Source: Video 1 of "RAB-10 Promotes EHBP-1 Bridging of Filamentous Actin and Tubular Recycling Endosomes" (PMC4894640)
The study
The authors work on the intestinal epithelial cells of living C. elegans. They test what the protein EHBP-1, its separate domains and its partner, the small GTPase RAB-10, do in the recycling of membrane proteins through endosomes near the basolateral side of the cells.

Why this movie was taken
It is the wild-type reference for a set of five movies; the other four show ehbp-1(tm2523) mutants, without or with added EHBP-1 fragments. It shows the intestine of a young adult with no mutation in ehbp-1. Green is hTAC-GFP, the alpha-chain of the human IL2 receptor fused to GFP, a model cargo taken up without clathrin and then recycled; it labels basolateral recycling endosomes. Single panel, one colour, spinning-disk confocal, 60x objective, 1 frame per second for about 3 min (180 frames). Live worms in this study were mounted on agarose pads with levamisole. No clock or scale bar is printed, and the pixel size is not given. The paper does not name the bright band at the left.

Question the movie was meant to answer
How do hTAC-GFP labelled endosomes look and behave over 3 min in a wild-type intestine?

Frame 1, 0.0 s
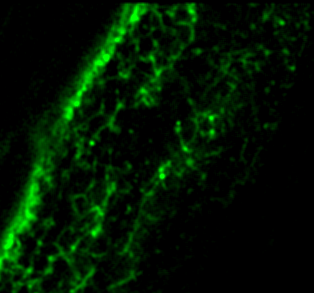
The intestinal cells are holding hTAC-GFP in a branched meshwork of basolateral recycling endosomes, the compartment that returns internalised membrane proteins to the cell surface. The receptor enters without clathrin, reaches early endosomes and is sorted into recycling carriers. From other work, active RAB-10 recruits EHBP-1, which is thought to couple these endosomes to actin and to help membrane bend into tubules. With normal EHBP-1, this worm sets the baseline for the mutants: how tubular the endosomes are, and how they move or remodel over three minutes.

In this first frame much of the cargo lies in thin tubules that fork and meet at brighter nodes, and in places they close into loops, with separate puncta among them. The nodes could be vesicular endosome bodies, tubule junctions or overlapping tubules; one optical section cannot tell. The tubules skirt rounded dark spaces, probably gut granules or lipid droplets that exclude the cargo. The bright, beaded band along one edge is probably plasma membrane seen edge-on, with endosomes crowded beneath it, though the marker alone does not identify it. The network fades toward the opposite side, perhaps as the cells curve out of focus. A still image shows tubular organisation, but not yet traffic or its direction.

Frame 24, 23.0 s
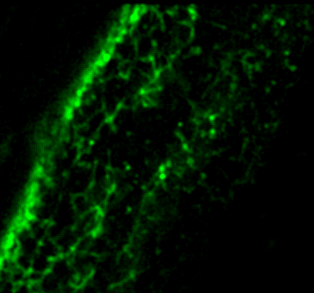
The recycling endosomes are reshaping their tubules while the larger network holds its place. The bright nodes and the beaded edge band stay put over 23 s, so the worm barely shifted and the local changes are probably real, though tubules can also slip in and out of the optical section.

The forked endosome near the band shifts its swelling slightly along its main arm and, at about 8–9 s, links to a neighbouring tubule, so the fork becomes a star by 12–19 s. The link could be fusion, or only contact or overlap. The tangled cluster next to it resolves into a bright node with a distinct side arm, and a loop beside a junction farther along begins to open on one side.

Across the dark space, two puncta start out stacked, and the lower one sits at the tip of a thin tubule that already joins it to a node. From about 10 s this swelling leaves its round neighbour and slides down the tubule, covering most of the way to the node by 23 s. Cargo-rich membrane is probably draining back toward the endosome body, the reverse of a carrier leaving.

Membrane tension from motors or actin could drive such changes, but neither is labelled. No cargo can be followed to the plasma membrane.

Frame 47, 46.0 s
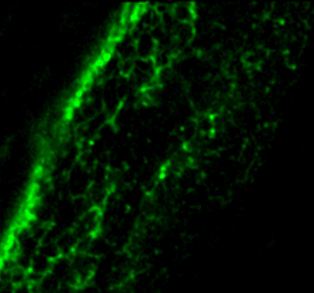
The recycling endosomes keep drawing membrane into nodes that barely move, and one tubule comes apart. Across the dark space, the swelling that was sliding down its tubule merges with the node by about 27 s. The tubule left behind thins in the middle at about 30–35 s. Its inner part stays as a stub on the node, while its outer part lies against the round punctum at about 33–38 s and is a separate, faint fragment by 45 s. This looks more like a break than simple retraction, since something remains beyond the gap, but a middle stretch tilting out of focus would look similar. In other work, hTAC-GFP tubules in this tissue often detach and their carriers fuse with facing endosomes (PMC7239482); fusion with the punctum is not shown here. The punctum survives and drifts slightly toward the node.

The star-shaped endosome keeps its centre while its link to the neighbouring tubule fades at about 27–30 s and returns by about 33–36 s; its main arm sharpens by 42 s. The loop beside the farther junction loses one wall by 36–39 s.

Fixed nodes with changing arms suggest anchoring, possibly to the cytoskeleton. No carrier can be seen reaching the plasma membrane.

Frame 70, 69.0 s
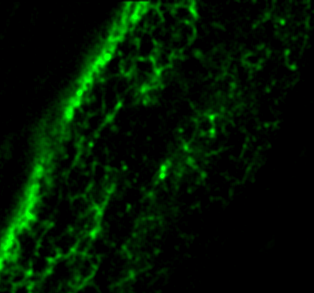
The recycling endosomes are losing thin links while their bodies and junctions stay put. The star-shaped endosome beside the band has a short arm pointing into the dark space, whose neck thins at about 60–64 s. A rounded body is left just off the junction and is still there at 69 s. The link to the neighbouring tubule also fades by 69 s, leaving a nearly straight tubule with a swollen centre and a bright tip. The short arm may have pinched off, or its neck may be too thin or too tilted to see; the rounded body does not move away as a released carrier would.

Farther along the same side of the dark space, the hooked tubule reads as a star-shaped junction by about 65 s, as an arm that was already present brightens and the hook's limb toward the band fades. These changes take several to tens of seconds and fit an anchored network whose tubules are pulled and released, probably by cytoskeletal forces and membrane tension.

Across the dark space, a long tubule trailing from a very bright pair of puncta fades to little more than half its starting contrast, and fine dots show around it. It may be fragmenting, but a slow focus change could do the same. The wild-type cells keep their tubular organisation throughout.

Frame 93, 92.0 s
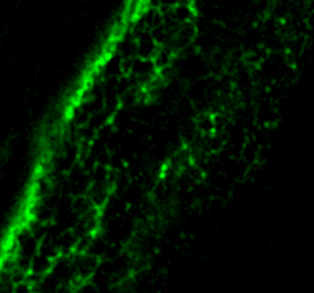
The recycling endosomes keep working the same anchored junctions, while one isolated punctum leaves the section. The round punctum across the dark space, bright at 69 s, moves away from its node by more than its own diameter within about 3 s and dims to roughly half. It lingers there, then vanishes between 82 and 84 s. The tubules beside it stay sharp, so a local event is more likely than a focus shift: it may have moved deeper or fused elsewhere, but neither is seen.

The star-shaped junction keeps both upper arms throughout. The arm farther from the band bows outward at about 78–84 s, around a rounded dark space, and is straight again by 88–92 s, giving a clean Y above a persistent stem and bright basal node. The arm changes path while the hub lasts, which fits a durable membrane hub under fluctuating pull.

Thinner tubules are less stable. One that bridged two endosomes near the beaded band parts from one of them at about 88–91 s and is shorter by 92 s, so some changes take only seconds.

A faint thread stands out from about 80–86 s between the very bright pair of puncta and the next node. It could be a tubule, though diffuse signal lay there before. No delivery to the plasma membrane can be followed.

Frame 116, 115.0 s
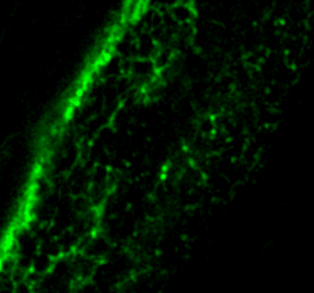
The recycling endosomes are redistributing membrane between swollen bodies and thin tubules. The endosome beside the band, last seen as a nearly straight tubule with a swollen centre, slims by about 108–111 s, as if membrane stored in the swelling had been drawn into its arms. The rounded body beside it regains a visible neck, so by 115 s the endosome is a finer, forked tubule. That return suggests the body was never released, only joined by a neck too thin or too tilted to see.

Across the dark space, toward the cell's far edge, a small spot begins to stretch at about 108 s and roughly triples in length by 114–115 s, with its far end fixed. This is a clear case of a tubule appearing to extend, although a tubule tilting into focus could also seem to lengthen.

The Y-shaped junction keeps both upper arms and an open fork, and its basal node stays put, which strengthens the idea of a durable hub.

Other membrane is withdrawn or lost: the thin tubule that parted from its partner near the band keeps shortening until about 100 s and remains as a short stub, through retraction or a slight focus change. The thread from the bright pair of puncta becomes barely traceable. No released carrier can be followed.

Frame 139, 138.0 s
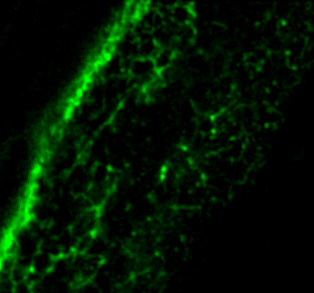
The recycling endosomes are putting out tubules from hubs that stay in place. The clearest case lies toward the cell's far edge, where the short rod keeps one end fixed while its other tip advances; it roughly doubles in length by 135–138 s, and a brighter spot marks the advancing end from about 132 s. The tip may have swollen or met another endosome. Directed extension over about 20 s fits a tubule pulled or pushed by the cytoskeleton, though no filament is labelled.

The Y-shaped junction adds a third arm, toward the band: it is faint from about 119–126 s and distinct by 134 s. With its two lasting upper arms, the junction is a many-armed star by 138 s above the same basal node. The hub can therefore form new branches, probably from its own membrane.

A compact node across the dark space gains two long arms by 134–138 s, making a wide V. Several tubules sharpen on that side together, so a slow focus change may add to real extension. The forked endosome near the band loses the neck to its rounded side body again by about 124–128 s, while the body stays.

The bright paired puncta remain two touching lobes, and the thread from them to the next node is traceable again. No carrier can be followed to the plasma membrane.

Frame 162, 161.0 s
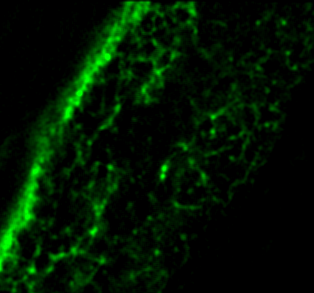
The recycling endosomes are drawing membrane back into hubs that persist. The many-armed star loses its arm toward the band by about 146–150 s, while its two upper arms remain. The gap between those arms then fills, so by 157–161 s the junction is a compact, three-lobed triangle, and the stem below it thins above the same basal node. Membrane is probably gathering in the junction from the lost arm and the stem. The basal node and other arms stay visible, so local retraction is more likely than a focus shift, though the lost arm could also have broken or tilted away.

Across the dark space, one arm of the wide V dims by the end. The newly extended tubule nearby bends into a shallow hook from about 146 s and keeps that shape, while the end that had advanced grows brighter. It may be pulled at that end or follow an organelle's surface. Tubules toward the cell's far edge look longer and more continuous, which a slow focus change could partly explain.

The bright paired puncta stay two-lobed, and a faint thread toward the next node remains. Their lasting contact gives no sign of fusion. No carrier can be followed to the plasma membrane.

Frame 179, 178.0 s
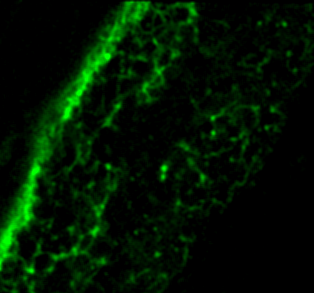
The recycling endosomes end the movie as they began, as a tubular network that rebuilds its branches around lasting hubs. The three-lobed junction opens again: the filled gap between its two upper arms clears by 175–178 s, leaving a V above the same basal node. Near the band, tubules close around a dark space by the end, probably following an organelle's surface.

Across the dark space, the hooked tubule thins in the middle from about 167 s, its signal there falling to about half by 170 s and leaving a bright body at each end. This fits fission, or drainage of membrane into the two ends, although loss of focus along the middle is possible. It completes a sequence in which one tubule extends, bends and divides its cargo between two bodies.

The forked endosome near the band draws in its lower tubule and swells at its centre by about 174 s. A long-lived punctum beyond its tip brightens about twofold at 166–173 s and falls back by 175–178 s. No bridge joins them, so this is no evidence of fission; the punctum may have moved through focus.

The bright paired puncta remain two-lobed. This wild-type baseline is therefore stable hubs with tubules turning over in seconds to tens of seconds; delivery to the plasma membrane was never resolved.

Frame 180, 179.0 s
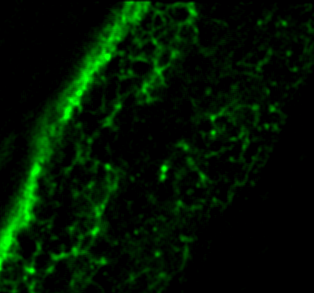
The recycling endosomes hold essentially the same network over this last second, so their hubs and main tubules persist from one frame to the next. The two-lobed puncta, the open V above its basal node and the forked endosome near the band all keep their positions and outlines, showing that the worm did not shift.

Only the faintest membrane differs. A thin tubule reaching toward the band loses its dim outer end and stops at a small swelling, while a short hook becomes clearer on the band's inner edge. Either could be a fine tubule retracting or extending, but a one-second change this dim is no larger than flicker or slight movement through the focal plane.

This qualifies my estimate of turnover within seconds: the branch changes that persisted over several frames are the firmer evidence, and the briefest ones may not be real remodelling.

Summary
The intestinal cells hold internalised hTAC-GFP in a tubular meshwork of basolateral recycling endosomes. From other work, RAB-10 and EHBP-1 jointly form or maintain these tubules, and EHBP-1 binds F-actin (PMC7239482); neither protein is labelled here. Over three minutes many nodes stay put while their branches change. Across the dark space a swelling slides down its tubule into a node (10–27 s); the tubule then thins in the middle and leaves a separate fragment by 45 s. A nearby punctum shifts at 69–72 s and vanishes at 82–84 s. The forked endosome near the band loses and regains the neck to a rounded side body. One junction keeps two arms and its basal node throughout, while a third arm grows by 134–138 s and is gone by 150 s. Toward the far edge a tubule extends (108–138 s), bends, and thins in the middle after 167 s. Anchored hubs with membrane pulled out and released would explain this. No carrier is followed to the plasma membrane.

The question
In this wild-type intestine, hTAC-GFP endosomes form a branched, partly looped tubular network with scattered puncta. Hubs and some arms last throughout, while other branches extend, bend, thin or disappear over seconds to tens of seconds. Remodelling is best shown by the tubule that extends and then divides its cargo (108–178 s). The pattern's correlation with itself falls from 0.96 after 1 s to 0.57 after 170 s, through remodelling and some slow drift. Little long-range movement is evident.

The movie answers the question partly: appearance clearly, behaviour less so. One optical section cannot always separate retraction or fission from focus changes. Other work reports that about 70% of budding tubules detach in wild type (PMC7239482); here possible breaks were seen, but no released carrier. The companion ehbp-1 mutant movie shows mostly separate round bodies with few tubules, consistent with a role for EHBP-1 in tubulation, but one animal of each kind, in different fields, cannot prove it.

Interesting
1. Some hubs outlast their branches: a very bright pair of puncta persists as two lobes from 0 to 179 s, and one basal node and the two arms above it survive as a third arm comes and goes. They may be anchored sorting sites. Persistence is fairly certain, anchoring is not. Image hubs with actin, microtubule and RAB-10 markers, then depolymerise each filament system.

2. Cargo may move along tubules in both directions: a swelling drains into a node at 10–27 s, whereas another tubule extends about sixfold at 108–138 s, then thins in the middle, leaving a body at each end. Fairly confident in the shape changes, low in fission. Add dynamin, RAB-10 and EHBP-1 markers and image fast volumes.

3. A long tubule trailing from the bright pair fades gradually, to about two-thirds of its contrast by 48 s, half by 80 s and almost nothing by 176 s, while tubules near the far edge look longer by 161–179 s. Membrane may be redistributing, but slow tilt or focus drift is at least as likely. Repeat with z-stacks and a stationary basal membrane marker, and photoconvert cargo to trace exchange.

